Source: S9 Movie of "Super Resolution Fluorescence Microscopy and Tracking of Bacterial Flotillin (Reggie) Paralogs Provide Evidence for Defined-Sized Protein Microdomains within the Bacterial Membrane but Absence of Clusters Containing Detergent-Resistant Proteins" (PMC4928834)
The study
The authors use super-resolution and time-lapse fluorescence microscopy of live Bacillus subtilis to examine the size, position and movement of assemblies formed by the flotillins FloA and FloT, and of other membrane-associated proteins that are biochemically co-isolated with them in detergent-resistant fractions.

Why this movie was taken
It is one of a set of two-colour time-lapses pairing a flotillin with another protein. Late-exponential-phase cells express FloT-CFP (a flotillin) from the ectopic amy locus and SecA-YFP (a component of the protein secretion machinery) from its original locus. The single panel appears to overlay red and green fluorescence on a greyscale transmitted-light image. The movie caption does not assign the colours; in the matching still figure SecA-YFP is red and FloT-CFP green, probably the same here. Frames are 200 ms apart, played at 6 frames/s; 10 frames, no printed clock. The scale bar is unlabelled (2 µm in the paper's still images; not stated for this movie).

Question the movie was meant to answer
How are the FloT and SecA signals positioned relative to each other, and how do they behave over time?

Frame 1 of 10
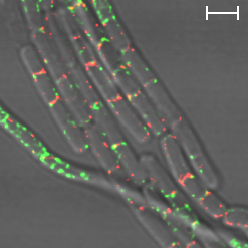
These Bacillus subtilis cells, still joined in chains late in exponential growth, are keeping two membrane-associated proteins in separate small assemblies along the cell envelope. SecA is the ATPase that pushes unfolded preproteins through the SecYEG channel, cycling between cytosol and membrane. FloT is a flotillin: it sits on the inner face of the membrane, oligomerises, and has been linked to membrane fluidity and proposed to gather partners such as secretion proteins into shared domains. Since both turn up in detergent-resistant fractions, the movie tests whether they share assemblies in living cells, and 200 ms sampling can show whether they move together.

Taking the channel assignment from the matching still figure, most SecA and FloT foci in this first frame lie apart along the lateral membranes. Both also collect at sites that look like division septa, where SecA often forms a band across the cell with FloT at its edge. Some signals overlap there, but two membranes meet at a septum and both proteins are crowded, so overlap need not mean a shared complex. FloT abundance varies widely: one curved chain is densely studded while neighbours carry few foci, perhaps reflecting uneven expression. A single frame cannot show whether any pair stays together.

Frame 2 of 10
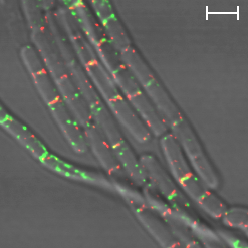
Within 200 ms the two proteins part ways: FloT assemblies rearrange over much of the cell surface while most SecA assemblies stay near where they were. SecA keeps its septal bands and many lateral foci, including an elongated one on a central cell's side. By contrast, the FloT focus beside the leftmost cell's upper septum is gone and FloT signal now overlaps the band itself, while two compact FloT foci appear farther down the chain where there was only faint signal. FloT probably diffuses laterally in the membrane, whereas SecA may be held by translocons engaged in secretion. The steps are too large to link individual FloT foci, and some may have left the focal plane.

FloT holds its place better at the septa of the densely studded chain, though lateral foci above one septum have thinned out. Its total signal falls by a little over a fifth, both in this chain and in the other cells, so bleaching or a change of focus adds a real loss to the movement. Overlaps that form or vanish this quickly favour transient encounters over a stable shared assembly at most sites, although one central septum keeps FloT on SecA throughout.

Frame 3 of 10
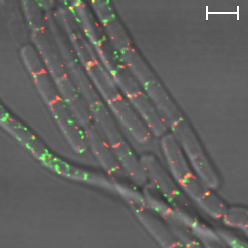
FloT keeps redistributing within the membrane while SecA largely holds its sites, so most of the pairings seen one frame earlier come apart. SecA still spans both septa of the leftmost chain and a septum in the central cells, but FloT has mostly left the overlaps there. Another central septum keeps FloT on its SecA. In a neighbouring chain, FloT now sits between two SecA foci at a septum where only SecA was evident before. This turnover suggests that FloT mostly passes near fairly stationary secretion sites rather than forming a lasting complex with them.

Below the leftmost chain's lower septum, one of the two compact FloT foci remains close to its earlier place and others appear nearer the pole, while the SecA focus beside them barely shifts. FloT in the densely studded chain also rearranges, with separate lateral foci giving way to irregular strands, perhaps assemblies blurred by movement during exposure. New FloT foci at the pole and septa show that assemblies moved, in the membrane or into focus. Total FloT signal nonetheless slips further, to about 70% of its starting level, so bleaching or focus may account for part of the losses.

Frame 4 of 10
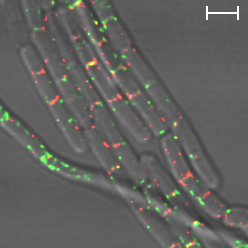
FloT keeps changing partners while SecA stays put. SecA still bands both septa of the leftmost chain, but the FloT that overlapped the lower band is gone and FloT now flanks it. In the short cell at the right, FloT leaves the SecA-rich septum, and new foci line the membrane farther along. Overlap grows instead at a central septum and appears at one lower down, so encounters form and dissolve at sites SecA already occupies. This fits mobile FloT meeting anchored or slowly exchanging SecA, though crowding at septa could produce the same overlaps by chance.

FloT is not uniformly mobile: below the leftmost chain's lower septum, a mid-cell focus and one on the lateral membrane remain near their earlier places, while the compact pair and the polar patch disappear. In the densely studded chain, the strands give way to discrete patches beside a septum that stays FloT-rich, which suggests the strands were transient arrangements or motion blur rather than a fixed network.

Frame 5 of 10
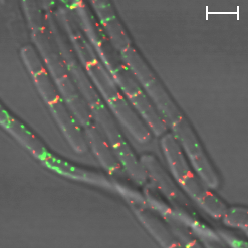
FloT returns to septa it had recently left, while SecA still occupies them. In the leftmost chain, FloT now runs across the upper septum alongside SecA and overlaps part of the lower band, with a FloT focus still at that band's edge. FloT also reappears at the SecA-rich septum of the short cell at the right, yet disappears from a SecA focus in a neighbouring cell. Such repeated visits suggest that FloT lingers around septa, perhaps circulating within the septal membranes or through the focal plane, without binding SecA stably. Crowding at septa remains an alternative.

Lateral SecA foci, including the elongated one, barely move, and FloT now touches one below the leftmost chain's lower septum. In the densely studded chain, FloT forms separate round foci along one side but a nearly continuous strand along the other. Motion blur alone would not readily explain that contrast, so closely packed or merging assemblies may contribute to the strand.

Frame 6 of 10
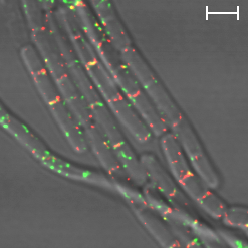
FloT now vacates even the septum where it had seemed most settled, while SecA keeps its sites. In the densely studded chain, the large FloT patch at the septum breaks up into a few small foci around persistent SecA, the nearly continuous strand becomes separate foci, and a bright patch appears farther along the cell. The strand was therefore not a lasting structure; closely spaced assemblies probably lined up briefly, although blur or movement through focus may contribute. This chain also loses about 30% of its FloT signal in the one interval while its SecA changes less and the other cells' FloT does not fall. Rearrangement alone cannot explain that, so some FloT has probably left the focal plane or bleached.

In the leftmost chain, FloT no longer crosses the upper septum, and its overlap with the lower SecA band shifts to the band's opposite end. A central septum loses FloT but keeps SecA, whereas FloT now touches the elongated lateral SecA focus. Some overlaps persist, including one at another central septum that has held FloT since the first frame, so longer-lived association at a few sites remains possible.

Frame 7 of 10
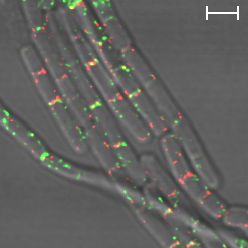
FloT regathers at septa while SecA keeps its sites, so septa look like places FloT repeatedly revisits. In the densely studded chain, a large FloT patch is back at the septum, touching SecA, while the bright patch farther along fades to a faint remnant. The chain's total FloT signal does not rise, so nearby foci probably converged there, though exchange through the focal plane could also balance out. This septum may be a favoured site after all.

Two central septa gain FloT across or over their SecA signal. Meanwhile, FloT leaves the upper septum of the leftmost chain and shifts off the SecA-rich septum of the short cell at the right. At the leftmost chain's lower septum, FloT forms a strand beside the SecA band, overlapping it only in part. A bright lateral FloT focus below it vanishes.

At one central septum, some overlap has now lasted through all seven frames. FloT covers a different part of the SecA band almost every time, however, so either FloT is retained there while it moves, or successive assemblies keep arriving at a crowded place.

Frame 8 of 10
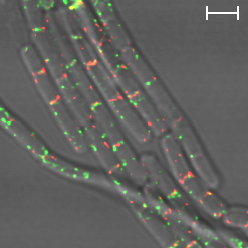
FloT thins out at several septa while SecA stays, but it does not leave them all. At the central septum that FloT had just bridged, SecA now forms the clearer band and FloT lies mostly just beyond it. Nearby, a compact site of strong overlap separates into SecA with little FloT on it, and at the central septum overlapped since the first frame the shared area roughly halves. At a lower septum, the main FloT focus is now at the opposite edge of the SecA band. By contrast, overlap more than doubles at a FloT-rich site, apparently a septum, at the far end of this group of cells. FloT therefore turns over quickly at some septa and accumulates at others, which fits repeated arrivals but leaves room for longer retention at a few sites.

In the densely studded chain, the regathered septal patch gives way to a strand along one side, and a cluster appears farther along the cell. FloT gathering there thus seems reversible within about 200 ms, through lateral movement or changing focus.

SecA is not wholly fixed: an arc seen at one cell pole only one frame earlier is again a small focus, perhaps through membrane–cytosol exchange, movement or focus.

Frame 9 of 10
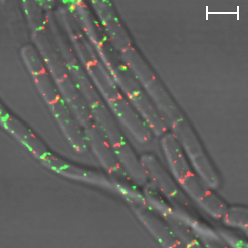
FloT rearranges around SecA once more, changing which part of a secretion site it touches. At the leftmost chain's lower septum, SecA still spans the cell, but its overlap with FloT switches from one end of the band to the other. FloT also moves from one side to the other of the SecA focus beside the elongated lateral one, which stays put. Two neighbouring septal sites gain overlap, while FloT leaves SecA near the end of the short cell at the right. Such swaps suggest passing contacts rather than a fixed complex, though crowding still makes chance overlap likely.

In the densely studded chain, FloT's separate foci and distant cluster give way to elongated patches near the septum, perhaps as assemblies merge, cluster or smear during exposure. FloT is not always fast: one lateral focus below the leftmost chain's lower septum stays close to its place. SecA can change too: its arc at a central septum shrinks to a small edge focus, through exchange, movement or focus.

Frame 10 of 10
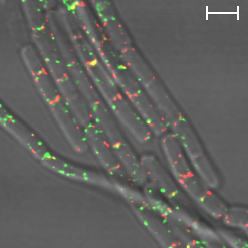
FloT again moves between contacts while SecA holds its main sites. At a lower central septum, FloT shifts from beside SecA onto it. At another septum, overlap switches to the opposite side and spreads over about half of the SecA band, and at a third it is lost although SecA remains. In the leftmost chain, FloT stays within the upper SecA band, at a slightly different point, and mostly flanks the lower one. The lateral FloT focus below that septum is no longer seen; it had held its place only from the frame before last, so it was short-lived or left focus. The elongated lateral SecA focus still barely moves.

In the densely studded chain, elongated FloT patches give way to a compact septal patch touching SecA and to separate lateral foci, so these arrangements are reversible.

Over 1.8 s, the two proteins behave as largely separate assemblies that meet mostly at septa. SecA is probably held by translocons while FloT moves in the membrane. One central septum showed some overlap in every frame, so retention or functional contact there remains possible. Across all cells, though, SecA overlaps FloT from the same frame no more than FloT from other frames: about 20% of SecA area around septa and 9% elsewhere either way. They share places rather than detectably moving together.

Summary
SecA drives preproteins through the membrane's SecYEG channel, while FloT oligomerises on the membrane's inner face and has been proposed to organise membrane domains. In these cells they form mostly separate assemblies that differ in persistence. From 0 to 1.8 s, SecA kept its main septal bands and many lateral foci, including an elongated one in a central cell: about 73% of SecA foci had a match close by in the next frame, against about 30% of FloT foci. Translocons probably hold SecA; in other work its membrane hotspots last 3–12 s and disperse when its ATPase is inhibited [PMC4918944]. A few SecA arcs came and went within one or two frames (1.2–1.6 s).

FloT rearranged in every 200 ms interval. In the leftmost chain it had left most SecA overlaps by 0.4 s, crossed the upper septum at 0.8 s, no longer did so at 1.0 s and lay within the band again from 1.4 s. In the FloT-rich curved chain, the septal patch broke up at 1.0 s, regathered at 1.2 s, became a strand at 1.4 s and was compact again at 1.8 s. That chain's FloT signal fell to about 40% of its start, while the other cells dipped by a third and recovered. Bleaching alone does not explain both; lateral diffusion, focus and display scaling may contribute.

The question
The movie answers much of it. FloT and SecA lie mostly apart along lateral membranes and meet mainly at septa. About 14% of SecA area carries FloT, several times more than when one channel is displaced (2–4%). Yet overlap is the same when FloT is taken from another frame, around septa (20%) and elsewhere (9%). Overlap therefore reflects shared places, with no detectable joint movement. In the companion FloT/NfeD2 movie, overlap is about 85% and does exceed the frame-swapped value, so joint positioning could have been seen. A stable complex shared by most assemblies is unlikely. Brief or rare functional contacts are not excluded: one central septum shows some overlap in all ten frames. If the channels were exposed sequentially, fast FloT would also be displaced from SecA. FloT's apparent speed needs caution, because in the companion FloT-YFP movie most foci persist over 400 ms; sparse CFP signal or display thresholding may exaggerate turnover here. The channel assignment comes from the still figure.

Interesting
1. FloT abundance differs sharply between chains, with dense foci in the curved chain and few in its neighbours. This could reflect uneven expression or physiological state. The difference is clear, its cause unknown. Compare a promoter reporter with FloT-CFP in single cells, and FloT at its native locus.

2. SecA persists as bands at septa, although TIRF imaging elsewhere found no preferred SecA addresses over minutes [PMC4918944]. Secretion might concentrate there, perhaps to supply wall enzymes, or the doubled membrane may simply give more signal. Persistence is well supported; enrichment is uncertain. Normalise to a membrane dye, measure recovery after septal bleaching, and block SecA's ATPase or perturb anionic phospholipids.

3. FloT repeatedly occupies septa, whereas lateral foci rarely last: one below the leftmost chain's lower septum held its place for two frames, but the site was empty at 1.0 s and at 1.8 s. Septal geometry or lipids might retain FloT briefly. I am moderately confident of the visits; a slow lateral class is not established. Track single FloT molecules faster in three dimensions, and test cells with division blocked.

